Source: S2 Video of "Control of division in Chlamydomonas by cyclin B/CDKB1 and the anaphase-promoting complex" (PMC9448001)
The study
The authors film single Chlamydomonas reinhardtii cells, which normally grow large and then divide several times in quick succession inside the mother wall (multiple fission). They follow fluorescently tagged cell cycle proteins in wild type and in temperature-sensitive mutants.

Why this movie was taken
It follows CYCB1-GFP (the alga's only cyclin B, tagged with GFP) in cdkb1-1, a temperature-sensitive mutant of the plant-specific kinase CDKB1, for comparison with wild type. Cells sit on agarose at about 33.3 °C, where CDKB1 is inactivated. Single focal plane, one frame per 3 min; printed clock 06:00 to 10:57 (h:min) from the start of filming. Bottom left: brightfield. Bottom right: CYCB1-GFP yellow, chloroplast autofluorescence blue. Black outline: cell, drawn by hand. White outline: computed smallest convex region holding 50% of the GFP signal. Top graphs, some absent early: chloroplast (blue) and chloroplast-corrected GFP (yellow) totals; total GFP (yellow) and its concentration in the white outline (black); intensity histogram in that outline; GFP surface plot. Scale bar length not stated.

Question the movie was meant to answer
How do the amount and distribution of CYCB1-GFP behave over time when CDKB1 is inactivated?

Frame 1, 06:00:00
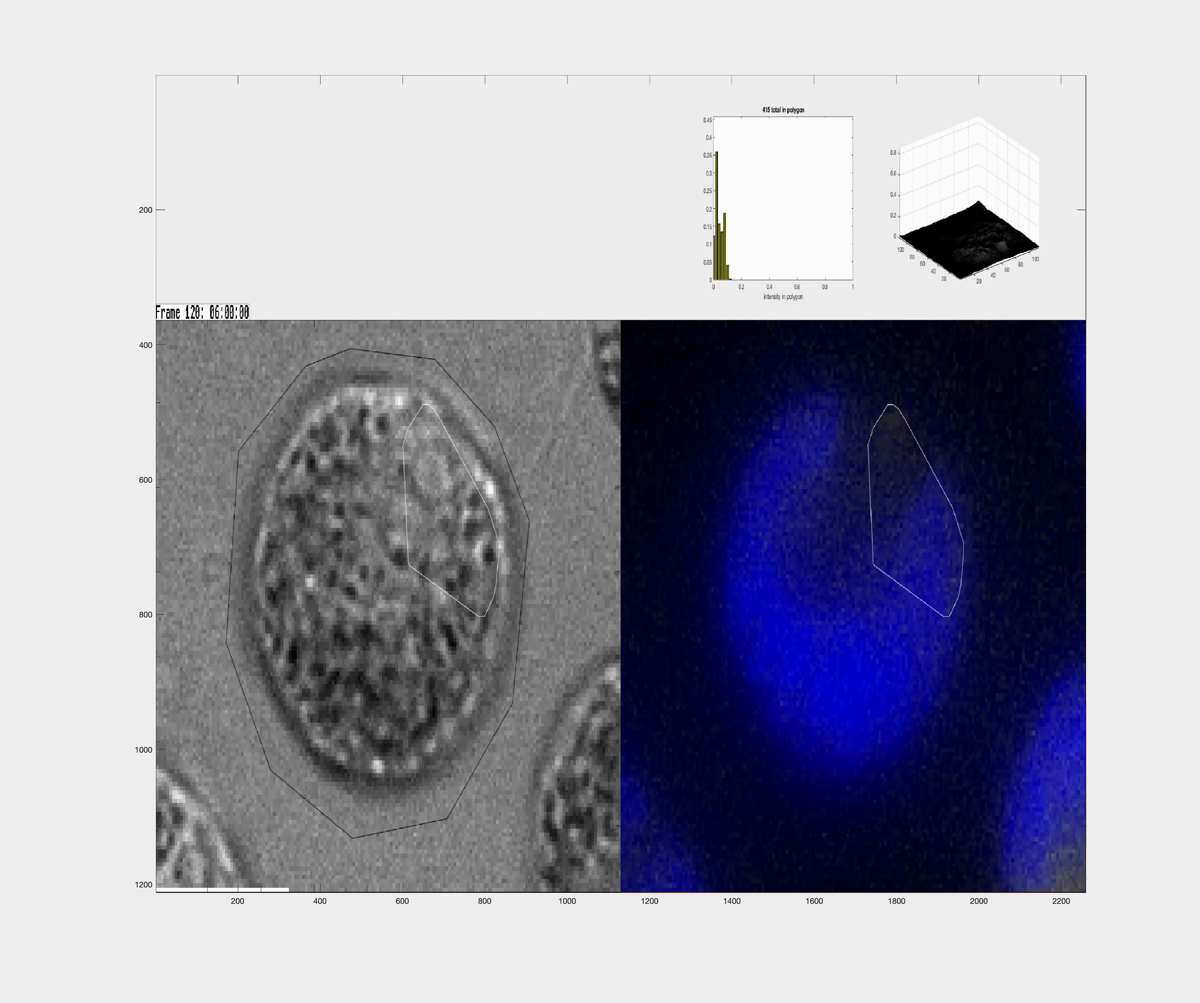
This *Chlamydomonas* cell is still a single, undivided cell, and it holds very little CYCB1-GFP. Its cup-shaped chloroplast, seen by autofluorescence, fills the base and flanks and surrounds a dim pocket of cytoplasm that opens toward one end, where the nucleus usually sits. Brightfield shows a small, clear round body near that opening, possibly the nucleolus or a vacuole. No cleavage furrow is visible.

Such a cell normally grows many-fold in G1, then runs through rapid rounds of DNA replication, mitosis and cleavage inside the mother wall. In wild type, cyclin B builds up, activates its partner kinase to drive mitosis, and is destroyed through the anaphase-promoting complex as each mitosis ends. CDKB1 is the main mitotic partner of CYCB1. With CDKB1 inactivated at this temperature, the movie asks whether CYCB1 still accumulates, where it gathers, and whether it is ever destroyed.

For now, intensities within the 50% region lie near the bottom of the scale and the surface plot is almost flat. That region stretches from the cytoplasmic opening over part of the chloroplast, so it probably reflects background or residual autofluorescence rather than a nuclear pool. The cell is probably in late G1, before cyclin B accumulation, although one frame cannot establish that.

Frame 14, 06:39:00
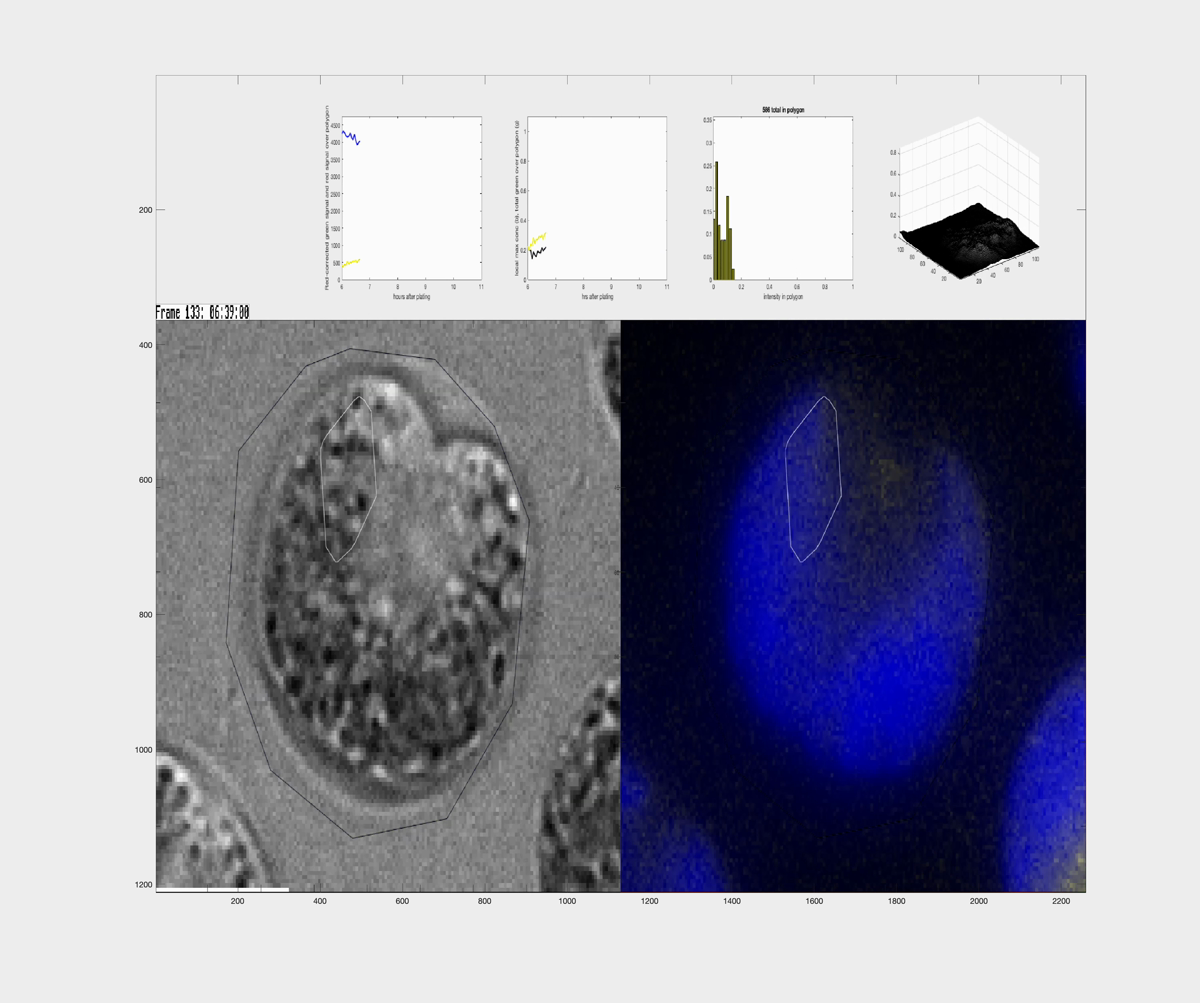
The cell has begun to furrow. The cytoplasmic end is smooth until about 06:27, slightly indented by 06:33 and sharply notched by 06:36–06:39, while the rest of the cell stays undivided. In wild-type *Chlamydomonas*, microtubules organised near the basal bodies guide the furrow from this end, so this is probably an incipient cleavage, although rotation of the cell could have brought an existing notch into focus. Starting a furrow evidently does not need full CDKB1 activity; whether it can finish remains to be seen.

Meanwhile CYCB1-GFP is beginning to accumulate: its total climbs from about 0.2 to 0.3. A faint patch appears in the chloroplast-free cytoplasm, with a slightly brighter small spot just beneath the notch, on the anterior side of a round clear body that looks like the nucleus. That would place it near the basal bodies rather than deep in the nucleus, but the signal is too weak here to be sure. The computed 50% region jumps between frames and now sits on the chloroplast flank, so it does not yet locate cyclin. My earlier late-G1 guess now looks too early; the cell was probably already close to division.

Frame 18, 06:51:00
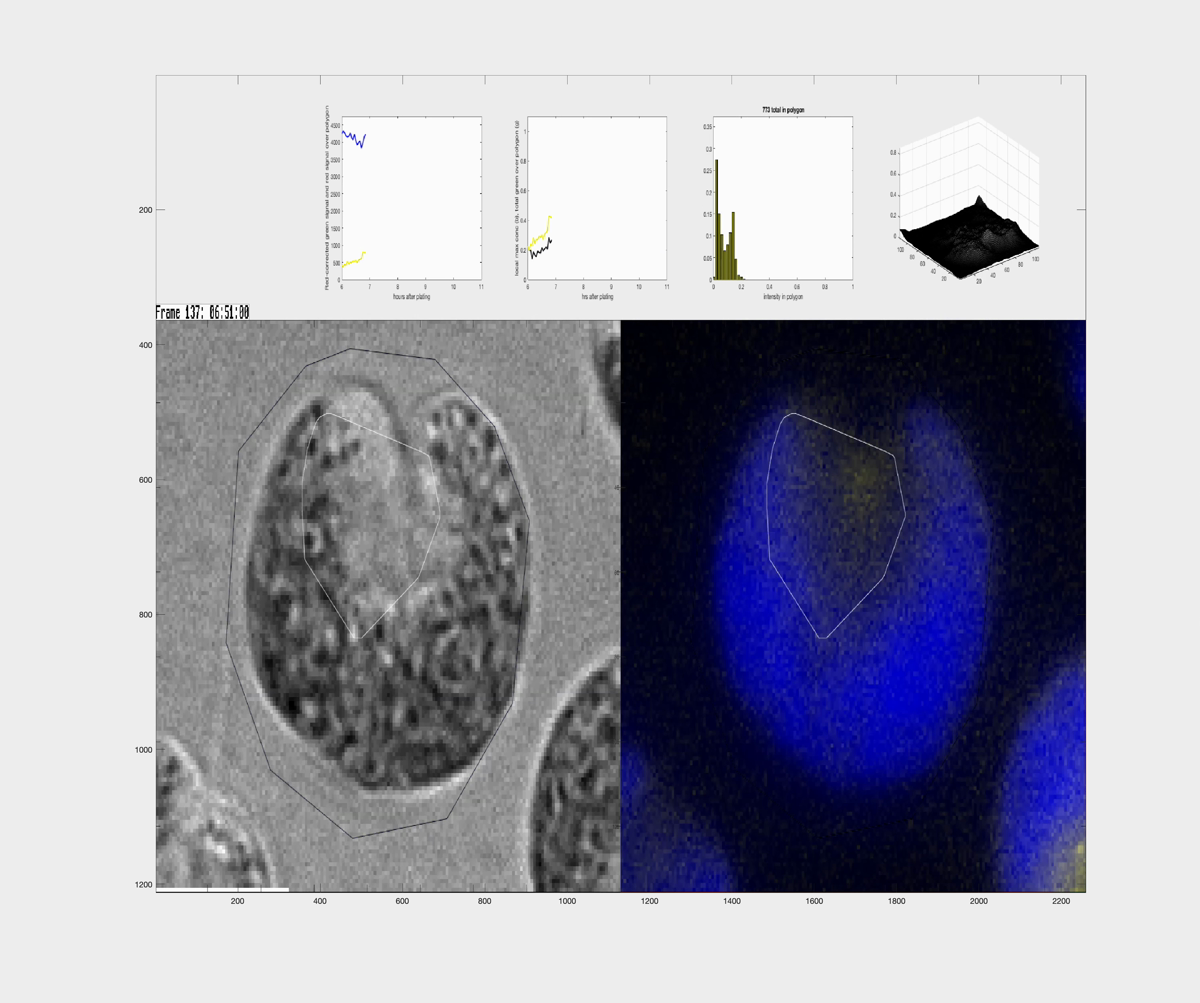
The cell drives its furrow inward while CYCB1-GFP continues to accumulate. The shallow notch becomes a narrow cleft between two lobes of nearly equal height, fastest in the last few minutes, though a focus shift sharpens its edges. Because the cleft deepens steadily at the same place, real ingression is now likelier than the rotation I allowed for. At 06:48 the base is also dented, in brightfield and in the chloroplast, but by 06:51 the dent is hardly visible and the chloroplast remains continuous.

Total CYCB1-GFP rises from about 0.3 to just over 0.4, mostly in one step at 06:45, and its concentration from about 0.2 to 0.26. The pool strengthens in the chloroplast-free cytoplasm, with a small brighter spot close beneath the cleft, and the 50% region settles over this pocket from 06:48. The spot could lie near the basal bodies or at the anterior side of the nucleus; without markers that is a guess.

In wild type, CYCB1-GFP collapses within about 3 min and the cell cleaves just afterwards. Here furrowing advances with no fall, so it probably began without mitotic exit; other work found that spindle formation depends on CDKB1 and CYCB1 (PMC8081180).

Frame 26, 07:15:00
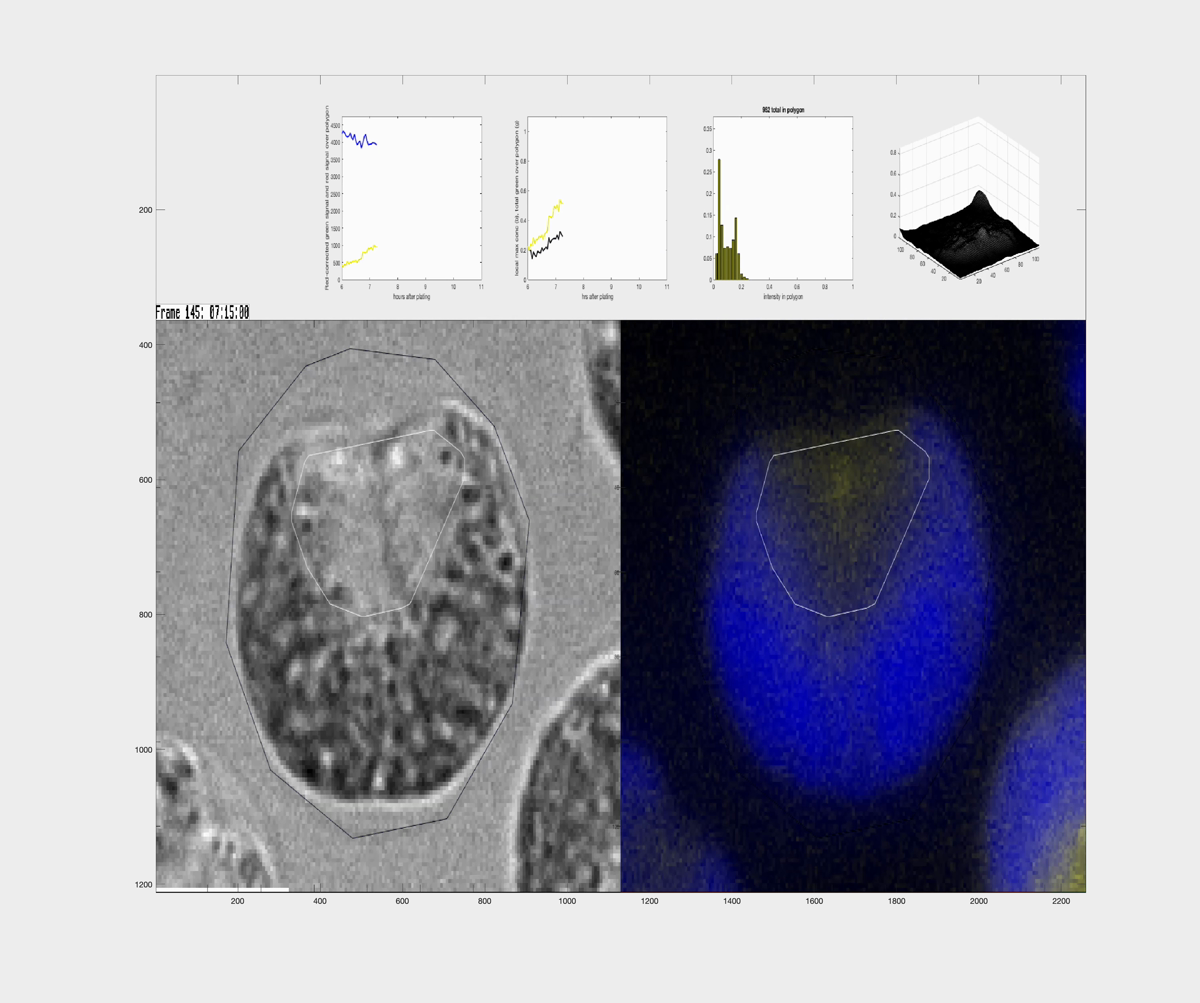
The furrow does not carry through to divide the cell. By 06:57–07:00 a pale line reaches from the cleft along one side of the clear cytoplasm, but the open cleft becomes a shallower notch between two rounded lobes by about 07:03, and by 07:15 the lobes have flattened and the anterior edge is nearly level. A thin seam still runs from the notch toward the chloroplast, so the lobes may have pressed together rather than the furrow having fully regressed; a slight turn or focus change could also hide the gap. My earlier reading of steady ingression was therefore too confident. The chloroplast remains continuous across the base, where a second indentation at 06:54 smooths out.

CYCB1-GFP keeps accumulating, its total rising from just over 0.4 to about 0.5 and its concentration to about 0.3. Besides the diffuse pool, it now forms a distinct small spot at the midline just below the notch, clear from 07:03 and drawn inward as the cell surface flattens. A spot so close to the furrow's origin probably lies near the basal bodies or a spindle pole, though no marker shows this. Nothing separates into two nuclear-sized pools. Cyclin synthesis probably still outpaces destruction, as expected if mitosis is stalled before exit. The tall surface-plot peak probably belongs to a brightening neighbour.

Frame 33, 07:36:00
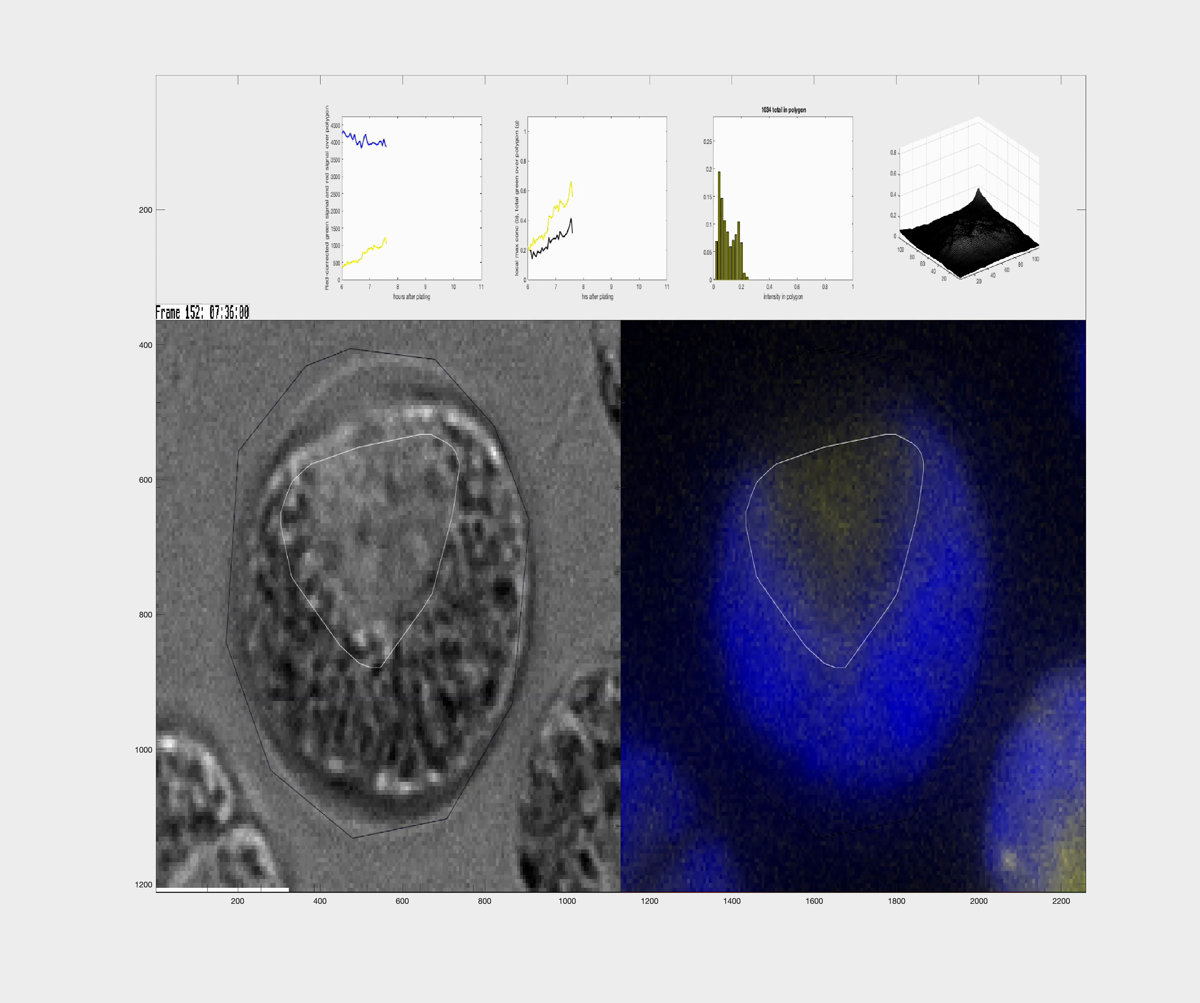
The cell remains undivided and keeps accumulating CYCB1-GFP, as expected if mitosis is blocked before cyclin destruction. The total climbs from about 0.5 to about 0.65 by 07:33, and concentration from 0.3 to 0.4. Both dip at 07:36, but the cell goes out of focus in that frame, so I would not read the dip as degradation by the anaphase-promoting complex.

CYCB1 fills the chloroplast-free cytoplasm as one diffuse pool with a small bright spot inside it, clearest at 07:33 and blurred at 07:36. At 07:30 the clear region looks rounded, with a small bright body that lies at the CYCB1 spot. The region may be a single enlarged nucleus, and the body could be a nucleolus or a pole-like structure beside the nucleus; no marker decides.

The furrow makes no further headway. The midline seam fades by 07:30, which favours regression over the closed-up lobes I suggested earlier, although a tilted cleavage plane could also lose contrast. An uneven shoulder persists anteriorly, and a basal indentation at 07:18–07:21 soon relaxes, so the cell surface still deforms, probably from cytoskeletal activity without productive cleavage.

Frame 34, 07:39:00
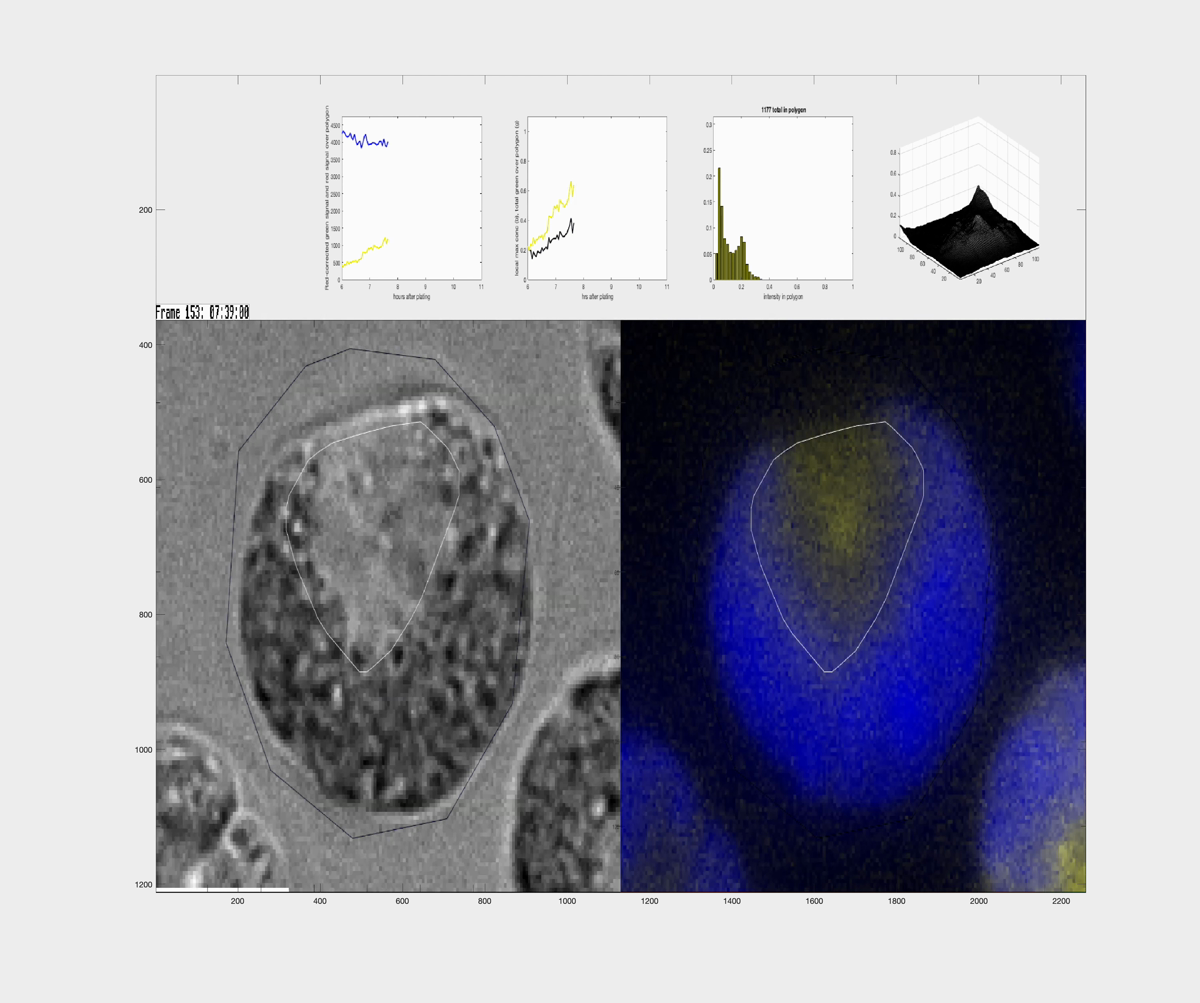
The cell keeps its CYCB1 and remains undivided. As focus returns, total CYCB1-GFP recovers from about 0.57 to 0.64 and its concentration from about 0.31 to 0.38, close to their 07:33 values. Such a rebound within 3 min supports reading the 07:36 dip as an out-of-focus frame. Destruction by the anaphase-promoting complex would normally have left the pool low.

CYCB1 still forms one pool in the chloroplast-free cytoplasm, brightest near its middle and fading toward the edges. A single nucleus holding much of the cyclin would fit, but its boundary is not clear here, so the enlarged nucleus I suggested remains a guess. Nothing shows the pool splitting in two, as might be expected if nuclei had separated.

The anterior edge is now smooth and sloping with no open notch, while the chloroplast stays continuous around the base. A faint oblique streak crosses the clear cytoplasm; it could be a remnant of the earlier cleavage plane or just cytoplasmic texture, so complete furrow regression is not established.

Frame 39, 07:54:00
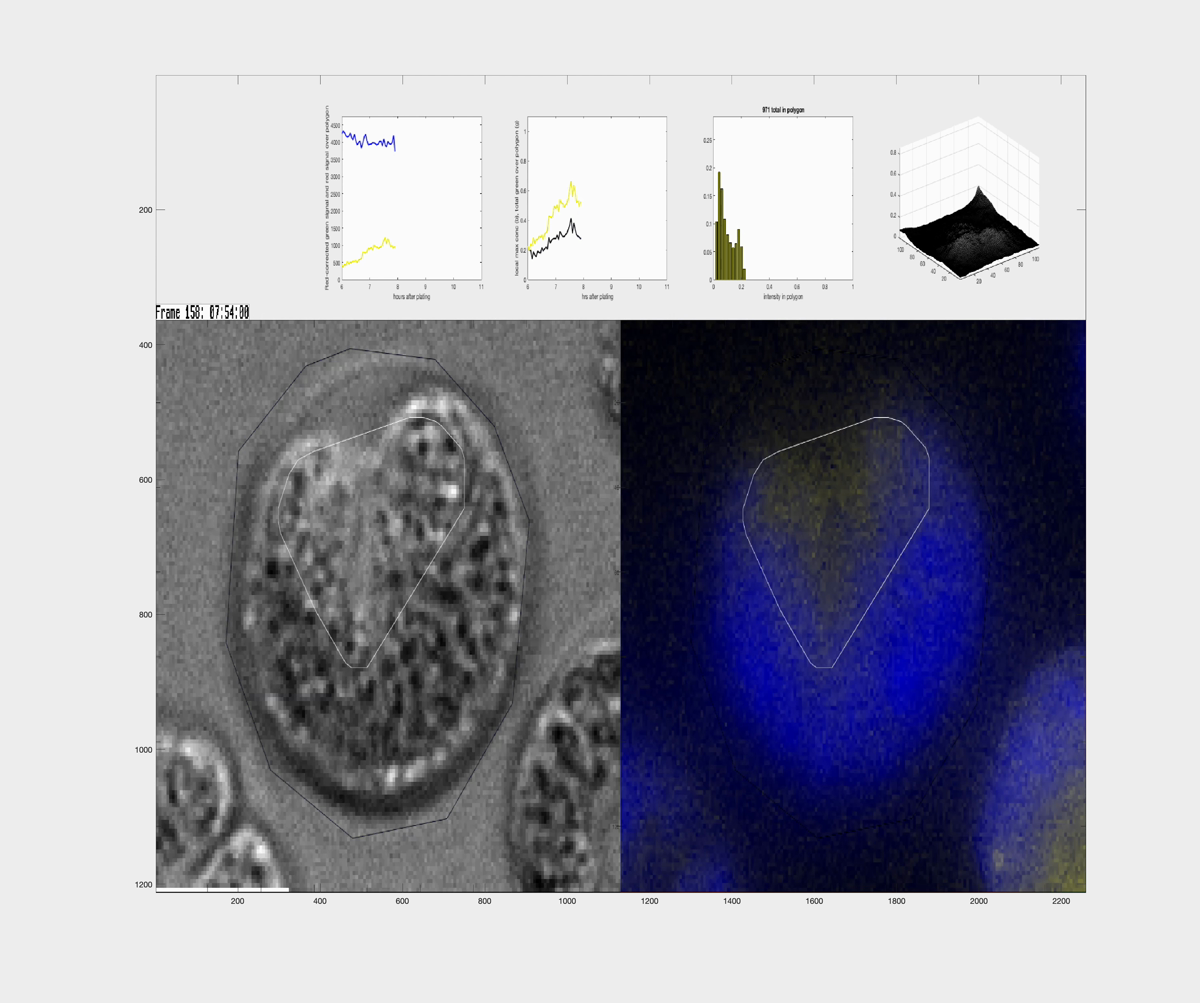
The cell is indenting again at its anterior end. A small dent appears by 07:42, and by 07:54 it separates two unequal lobes, with a pale seam running from it through the clear cytoplasm. A faint arc bridging the lobes is probably the mother wall, which would place the furrow beneath it. The return of the notch and seam weakens my case for regression: the furrow may have persisted out of view, or a new attempt may have begun. The base remains undivided, so the cell still has not completed cleavage.

CYCB1-GFP falls from about 0.64 to 0.51 and its concentration from 0.38 to 0.28, mostly by 07:45, then levels off near the amount it held between 07:09 and 07:24. The central spot disappears. By 07:54 the dark notch divides the anterior part of the pool into two arms that join below it; this follows the infolding and is not two separate nuclear pools. Partial destruction by the anaphase-promoting complex is possible. However, the focal plane shifts and a neighbour's compact signal blurs too, so lost focus probably explains at least part of the drop. A wild-type exit removes most CYCB1 within one 3-min interval, whereas this cell keeps over four fifths of its pool.

